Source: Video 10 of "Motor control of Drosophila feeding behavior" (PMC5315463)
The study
The authors map the muscles and motoneurons of the adult Drosophila proboscis (parts: rostrum, haustellum, labella), then switch chosen motoneurons on or off in living flies to test what each does in proboscis movement.

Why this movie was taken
It is one of the light-activation tests. An adult GMR26A01-Gal4, cha-Gal80 > UAS-Chrimson fly, mounted on a glass coverslip in a dark room, is filmed under control light (475 nm, blue), activating light (633 nm, red), then control light again. Chrimson is a red-light-gated channel that excites neurons; cha-Gal80 blocks expression in cholinergic neurons, leaving one left-right pair of proboscis motoneurons. In this fly the caption describes activation of a neuron on one side only. Image colour is the illumination, not a marker. A side view sequence comes first, then a front view (called top view in the related figure). No sugar stimulus is mentioned. Recordings were made at 25 or 50 frames/s; playback speed and scale are not given.

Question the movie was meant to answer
Does the position of the proboscis change with the light, and if so, which part moves and in which direction?

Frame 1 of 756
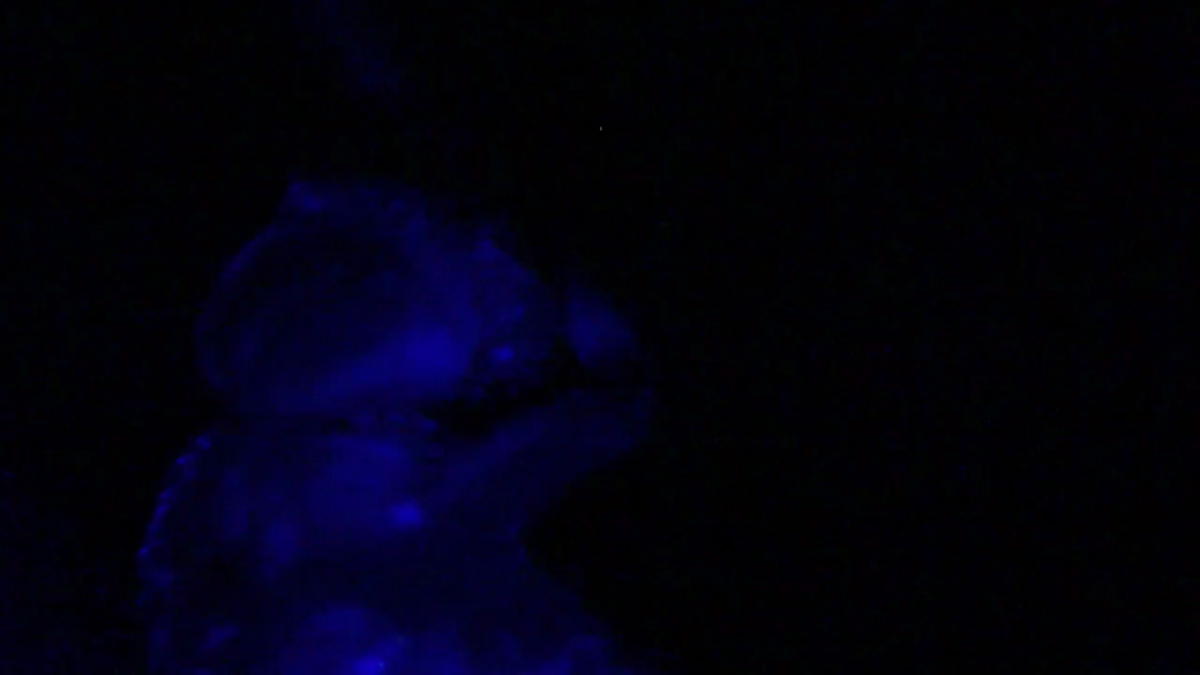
The fly's proboscis is at rest, or near it, under control light, before its chosen motoneuron is driven. This feeding organ is a chain of rostrum, haustellum and labella, folded against the underside of the head between meals. In flies generally, taste input reaches motoneurons in the subesophageal zone, whose axons excite paired muscles. Separate muscles swing the rostrum, unfold or flex the haustellum, and extend or spread the labella, while retractors fold the organ back (PMC7316511).

Here no sugar is mentioned, so light is meant to bypass taste and command the motor output directly. Fly motoneurons are typically glutamatergic, which is why cha-Gal80 can remove Chrimson from cholinergic cells yet spare them. Red light should depolarize the motoneuron and contract its muscle. With only one side active, the pull may be unbalanced, which makes the later front view informative.

In this dim side view, the large oval eye marks the head above the bristled thorax. The lower face ends in a short, bristled outline, as expected for a folded proboscis. The small lobe in front of it is separated from the face by a gap and lies in line with the limb rising from the thorax, so it is probably part of a bent foreleg. Blue light can weakly excite Chrimson, so this is a low-drive baseline, and one frame cannot show whether the organ is still.

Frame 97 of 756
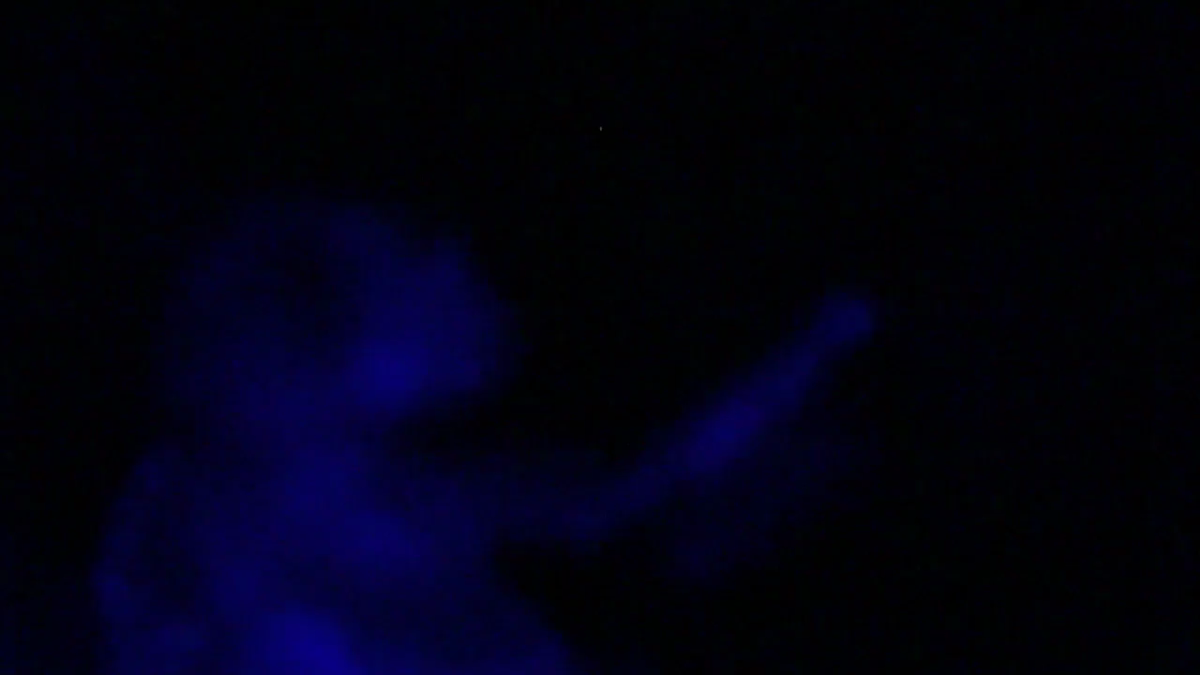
The fly is moving its forelegs vigorously under control light, while its proboscis shows no clear extension. When the legs swing clear of the face early in the interval, the lower face ends in a compact, rounded outline, as expected for a folded rostrum and haustellum. The forelegs then bend, cross in front of the head and reach out again. The long rod now projecting forward joins a limb from the thorax at a bend, so it is a foreleg, not an extended proboscis.

Leg movement is probably spontaneous struggling by the tethered fly, driven by motoneurons in the thoracic ganglia, separate from those that move the proboscis. It shows that the fly is awake and motor-competent, so the folded organ is not simply due to paralysis. The head is now out of focus, so small proboscis movements late in this interval cannot be excluded.

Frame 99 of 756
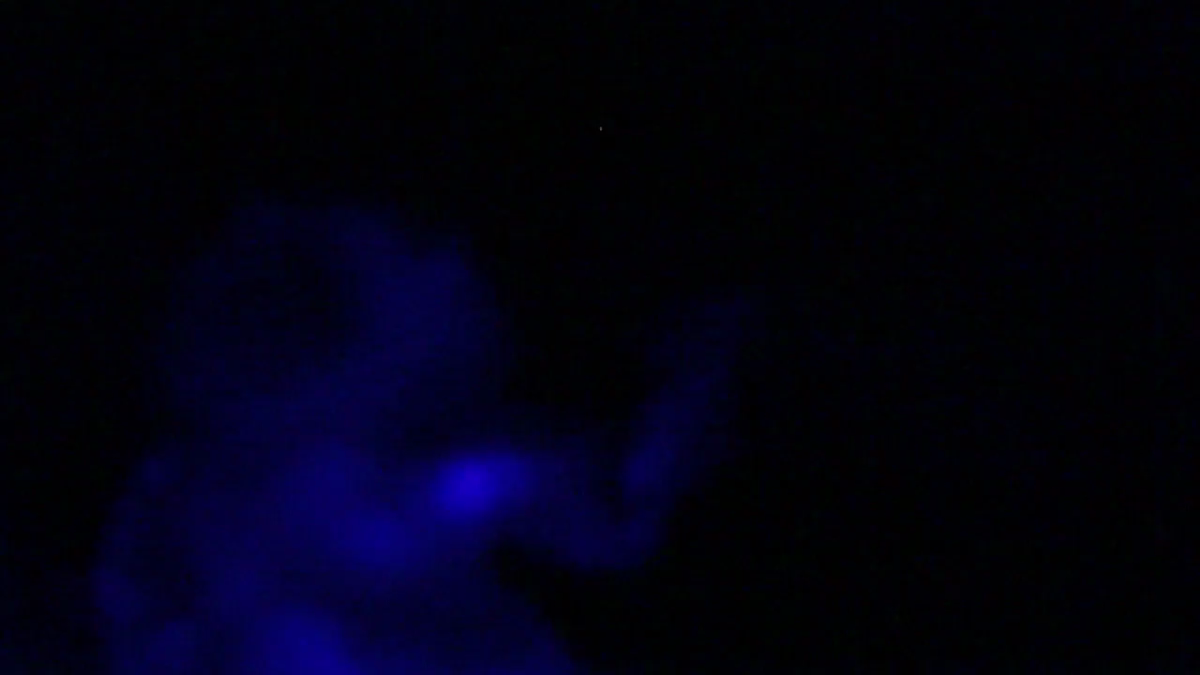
The fly is flexing its foreleg, still under control light. In just two frames, the far part of the limb swings back toward the head, from a long forward reach to a steeper, more folded position, while the part nearer the body still joins the thorax. The sharpening angle between them is probably the femur-tibia joint closing. In flies generally, tibia flexor motoneurons in the thoracic ganglion contract muscles inside the femur while the extensors relax, so a reach can reverse this fast. This fits the ongoing struggling and gives no reason to invoke the targeted proboscis motoneuron.

A bright patch has appeared between the lower face and the limb's base. It is most likely a leg segment turning to catch the light, perhaps from the other foreleg. A proboscis tip cannot be strictly excluded, because the face is blurred and dimmer, but no rostrum or haustellum can be traced from the face to it, so it is not evidence of extension.

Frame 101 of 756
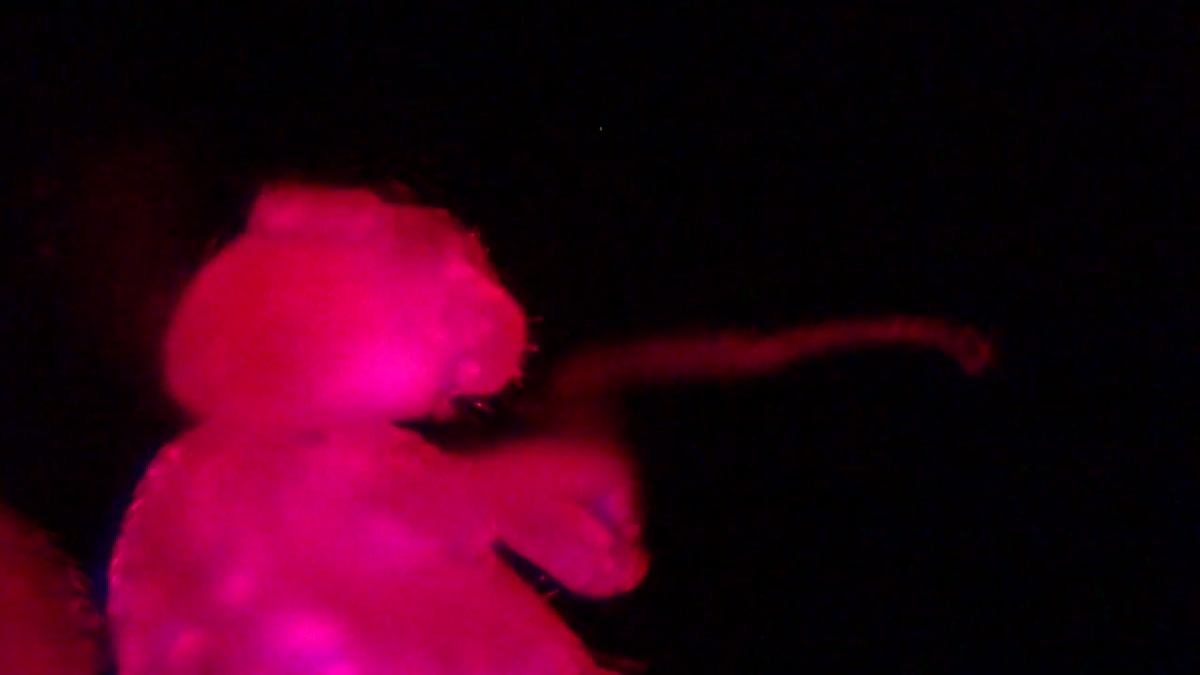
The targeted motoneuron has just entered its drive period: red light now reaches the fly, so Chrimson should open and let in cations, depolarizing the cell toward firing. The proboscis has not visibly extended. The lower face still ends in a short, bristled lobe tucked close above the foreleg base, with no long rostrum or haustellum projecting. A small lift of the rostrum cannot be excluded, because the face was too dim and blurred just before to compare.

At most two frames have passed since the switch, so spiking, neuromuscular transmission and contraction may not yet have built up enough force to move the organ.

The thin process reaching forward is a foreleg's distal segments, probably tibia and tarsus, ending in a hooked tip. The limb has gone from flexed to extended in two frames, no faster than its swings under control light, so I would not call it light-evoked. The thorax keeps its place across the switch, which gives no sign of a cut; the sharper head probably reflects the brighter, differently coloured light. The earlier bright patch lies where the foreleg base is now resolved, supporting a leg origin.

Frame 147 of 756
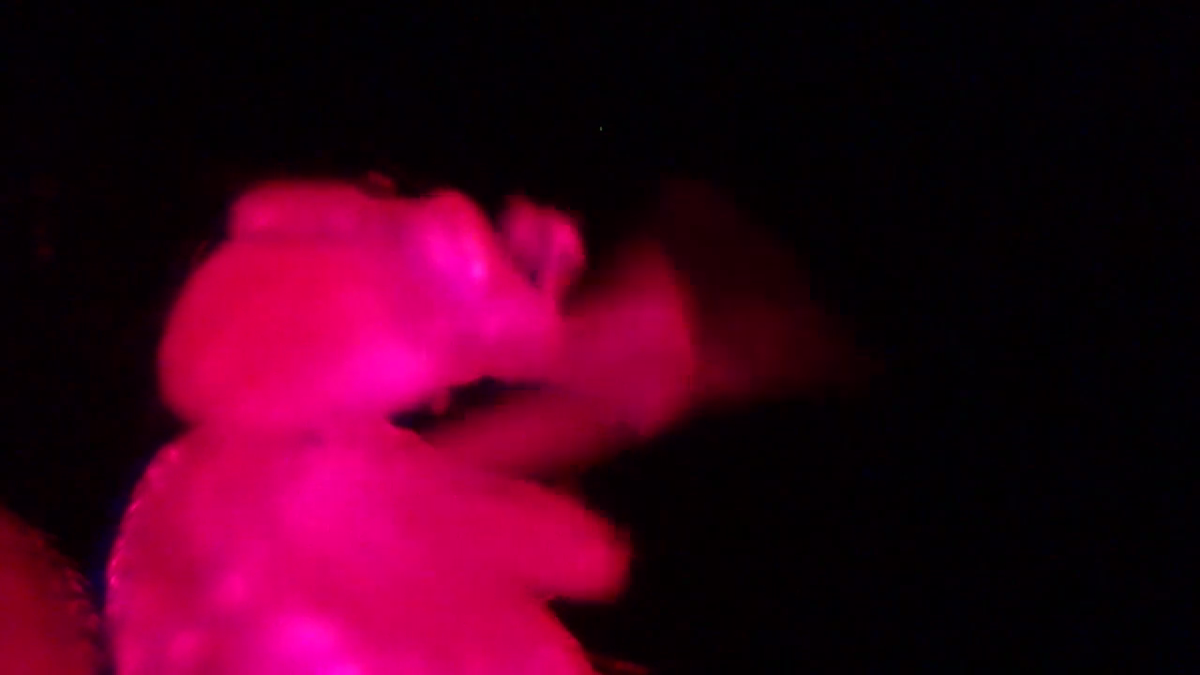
The fly is now swinging its proboscis forward under red light, as expected if the Chrimson-driven motoneuron is contracting a muscle that protracts the rostrum. The bristled lobe tucked against the lower face first edges out about 6 frames after the switch and reaches nearly its full advance by about 25. The rostrum becomes a stalk bridging face and tip, and two finger-like organs, probably the maxillary palps it carries, emerge into view. This delayed rise suits muscle force building under sustained drive better than a brief twitch.

The haustellum also opens partway, but does not stay open. Near full advance the part beyond the palps becomes a distinct neck and its tip swings down from the palps; it then folds back up against them, costing about a quarter of the advance, and opens again before the interval ends. The palps stay exposed throughout, so the rostrum remains protracted while the haustellum cycles. In other flies, driving the rostrum protractor of muscle 9 also extends the haustellum, perhaps through mechanical coupling (PMC7316511); the same could apply here, or the fly may be moving the haustellum itself.

The forelegs keep struggling and at times lie close to the tip, so leg contact or a spontaneous extension remains possible. This side view cannot show whether one-sided drive pulls the organ off the midline.

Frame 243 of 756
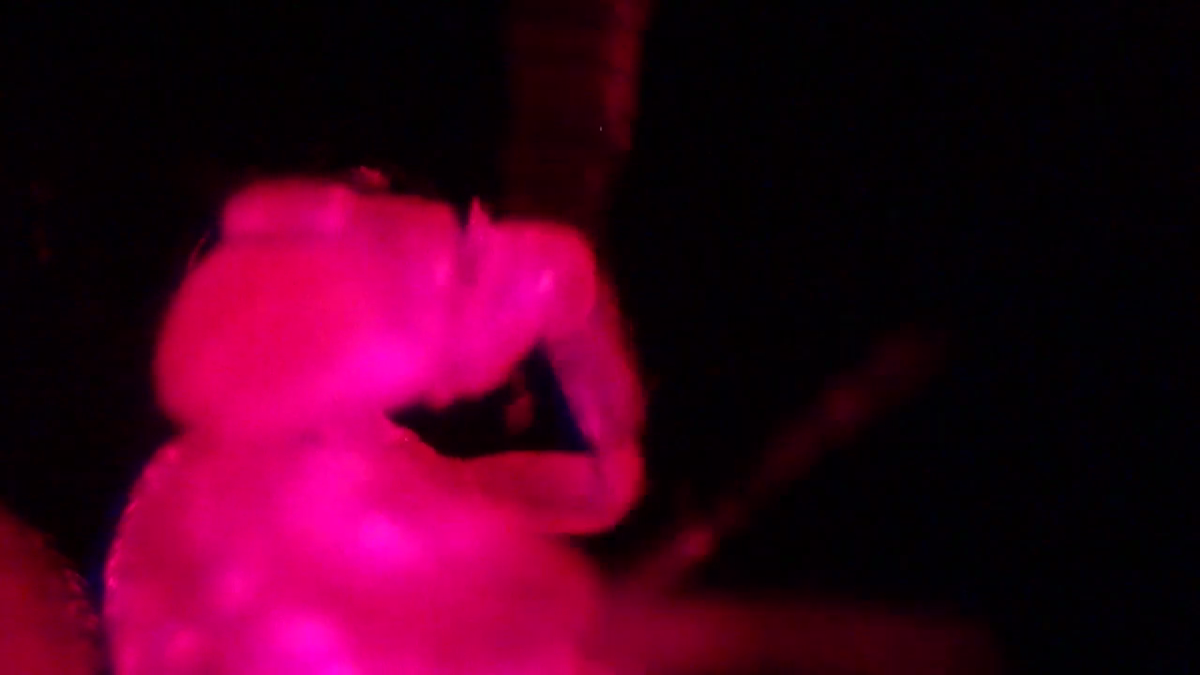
The fly repeatedly folds and re-extends its proboscis although red light, and so presumably Chrimson drive, continues. It starts with the tip folded up beside the palps, then the rostrum stalk lengthens and the part beyond the palps opens into a neck, probably the haustellum unfolding partway. After one brief refolding this posture is held for about 20 frames at full advance. Next the tip comes in, the palps sink back toward the face and the rostrum itself retreats, leaving about 40% of the peak advance. The organ then slides out again almost to its peak, and is abruptly folded back once more just before the interval ends.

Constant light therefore does not give constant posture. The return to nearly full advance argues against a simple one-way decline in Chrimson current, firing or muscle force as the cause of the first retreat. Other muscles flex the haustellum and retract an extended rostrum in flies (PMC7316511), so retractor motoneurons, which the fly still controls, may be opposing the driven muscle.

The forelegs are an equally serious candidate: a bent foreleg segment lies under or against the tip at three of the folding steps, including the last and most sudden one. The overlap does not prove contact, because the legs could pass in front or behind. A spontaneous contribution also remains possible.

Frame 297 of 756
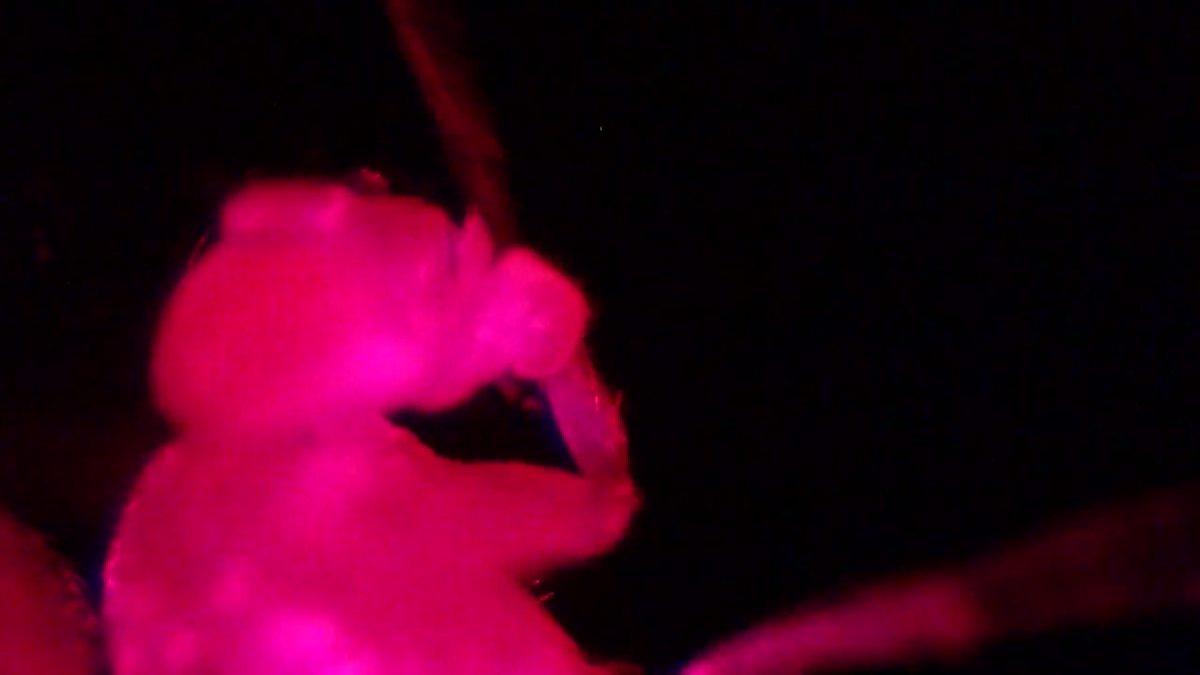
The fly keeps its rostrum partly protracted under continuing red light, but no longer reaches its earlier full advance. After a blurred moment of fast leg movement, the compact, bristled tip moves out to about two-thirds of the peak, eases back to about 40%, and wavers between these levels to the end, without returning to the tucked posture seen at the switch. The palps stay close to the tip and no haustellar neck opens, so the haustellum is probably folded again while the rostrum holds part of its swing.

This pattern suits a sustained protracting pull from the Chrimson-driven motoneuron with varying opposition, perhaps from retractor muscles under the fly's own control. The smaller excursions also fit some loss of Chrimson drive or muscle force late in the light period, although fading alone would not produce the repeated outward steps.

The forelegs remain a confound, because their distal segments repeatedly cross or lie against the tip. At one point the nearer foreleg folds below the tip while the rostrum stays out, and later a foreleg swings well clear while the tip stays drawn back. That leg is therefore probably neither holding the organ out nor holding it in at those moments, although another limb passes behind.

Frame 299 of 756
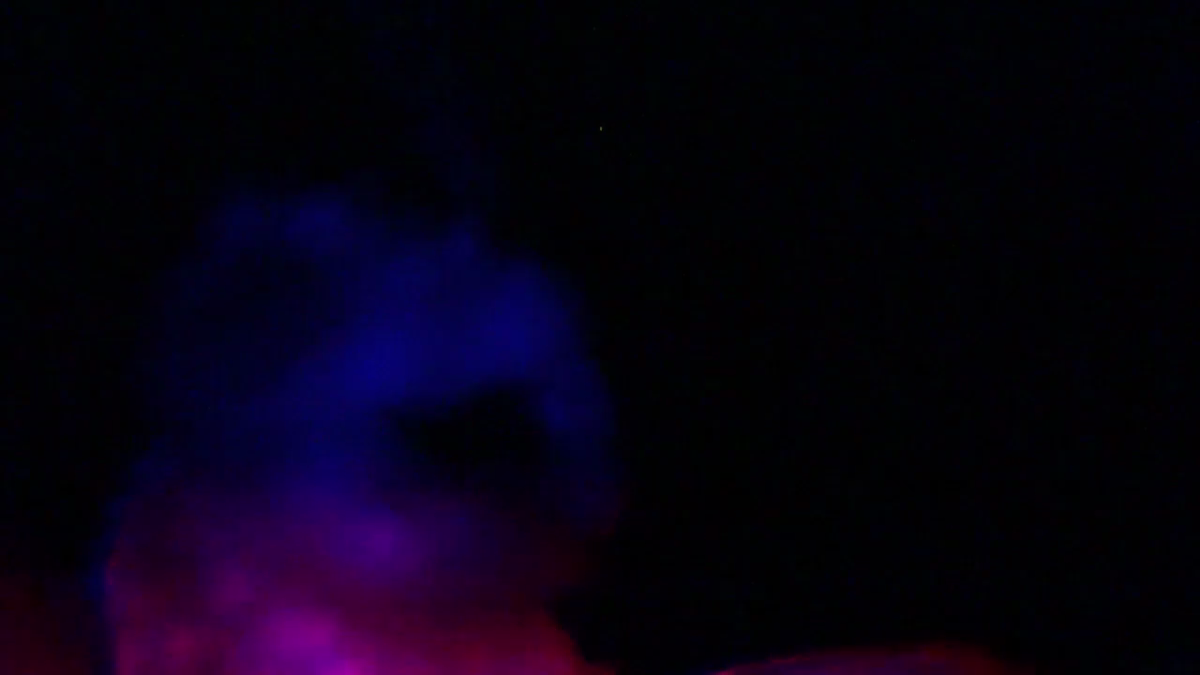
The targeted motoneuron is losing its red drive, so its Chrimson channels should begin to close and its membrane repolarize toward rest. The head is already lit only by dim control light while the thorax still carries some red; this split probably comes from the camera reading out the frame as the lamp switches, not from different tissue responses.

The proboscis has not visibly retracted yet. A faint rounded bulge persists in front of the face where the protracted tip was, and the bent foreleg still encloses the same dark gap beneath it, so this switch shows no sign of a cut. Fine position is lost in the blur, and a small movement could be missed.

A lag is expected, because channel closure, the end of firing and muscle relaxation all take time, and folding the rostrum probably also needs elastic recoil or retractor muscles. The coming control period is therefore the real test of whether the protraction depended on light.

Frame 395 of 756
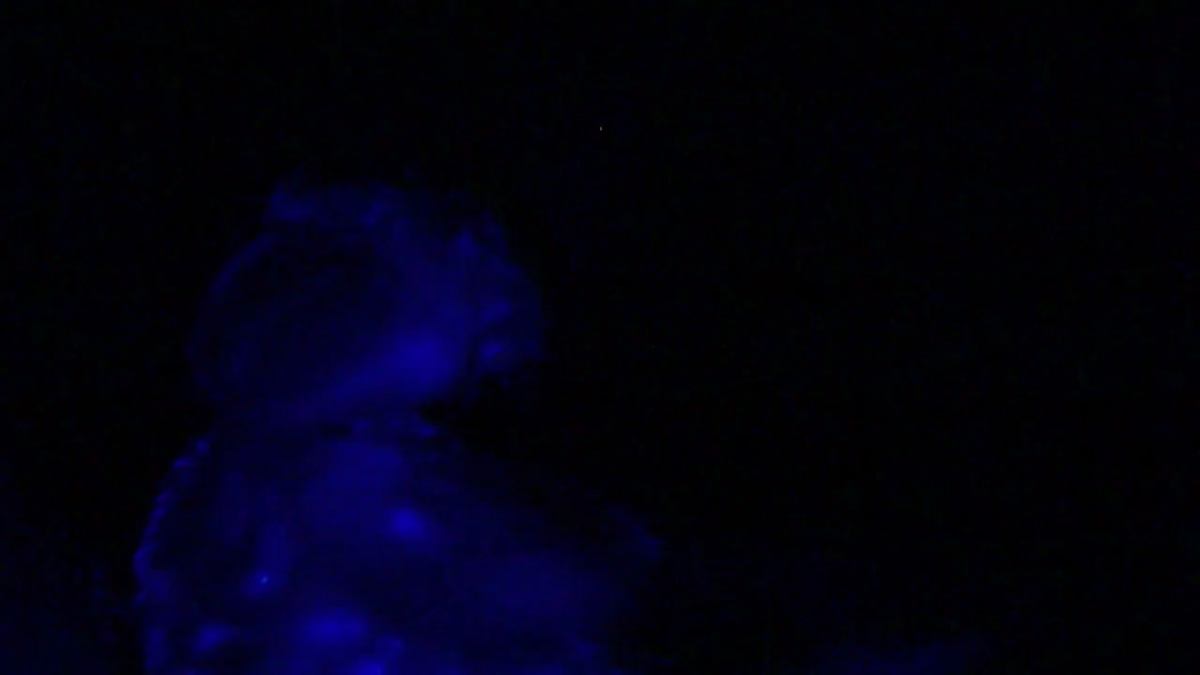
The fly has folded its rostrum back under control light, as expected once the targeted motoneuron loses its Chrimson drive and the protractor muscle relaxes. The bulge that still stood in front of the face at the switch is gone within 16 frames. Blur hides the path of withdrawal, but once focus returns the lower face ends in a compact, bristled outline with no stalk, and it shows no clear protraction through the rest of the interval. Elastic recoil, retractor muscles or both probably fold the organ, and any weak excitation of Chrimson by blue light is evidently not enough to hold it out.

The forelegs still reach and fold repeatedly while the proboscis stays tucked. Struggling alone therefore does not push it out, which weakens the leg-contact explanation. Out under red and back under control light makes a light-driven rostrum protraction more likely, although the partial retreat under red means a spontaneous contribution is still possible in this single side-view cycle.

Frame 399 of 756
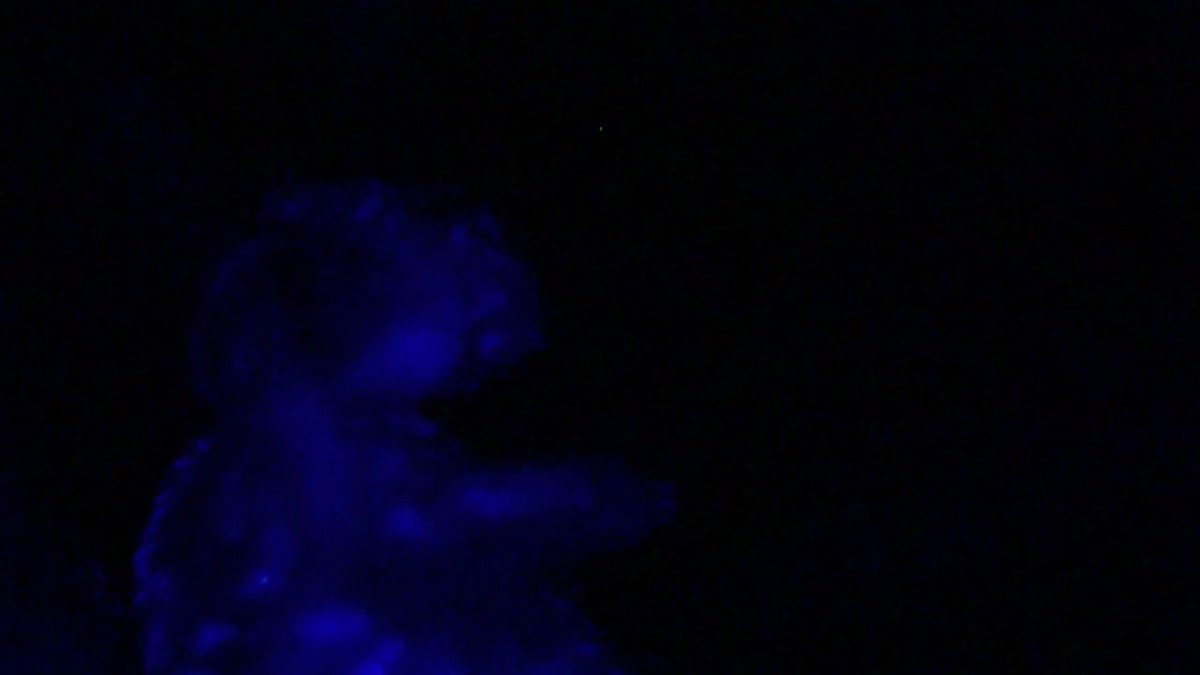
The fly keeps its proboscis folded under control light while it raises a foreleg, so the leg motor system is active and the targeted proboscis motoneuron still gives no visible output. Over four frames, the limb lifts from a low, blurred position against the thorax to a nearly level reach just below the head. Meanwhile the lower face keeps the same short, bristled outline, with open space between it and the leg and no rostrum stalk crossing that gap.

A faint, out-of-focus band also appears over the neck and the back of the eye. It is probably another leg swinging between the fly and the lens, which would mean the struggle involves more than one limb.

Thoracic leg motoneurons are evidently recruited here without rostrum protraction. This again argues that struggling alone does not bring the proboscis out, though four frames add only a little to that case.

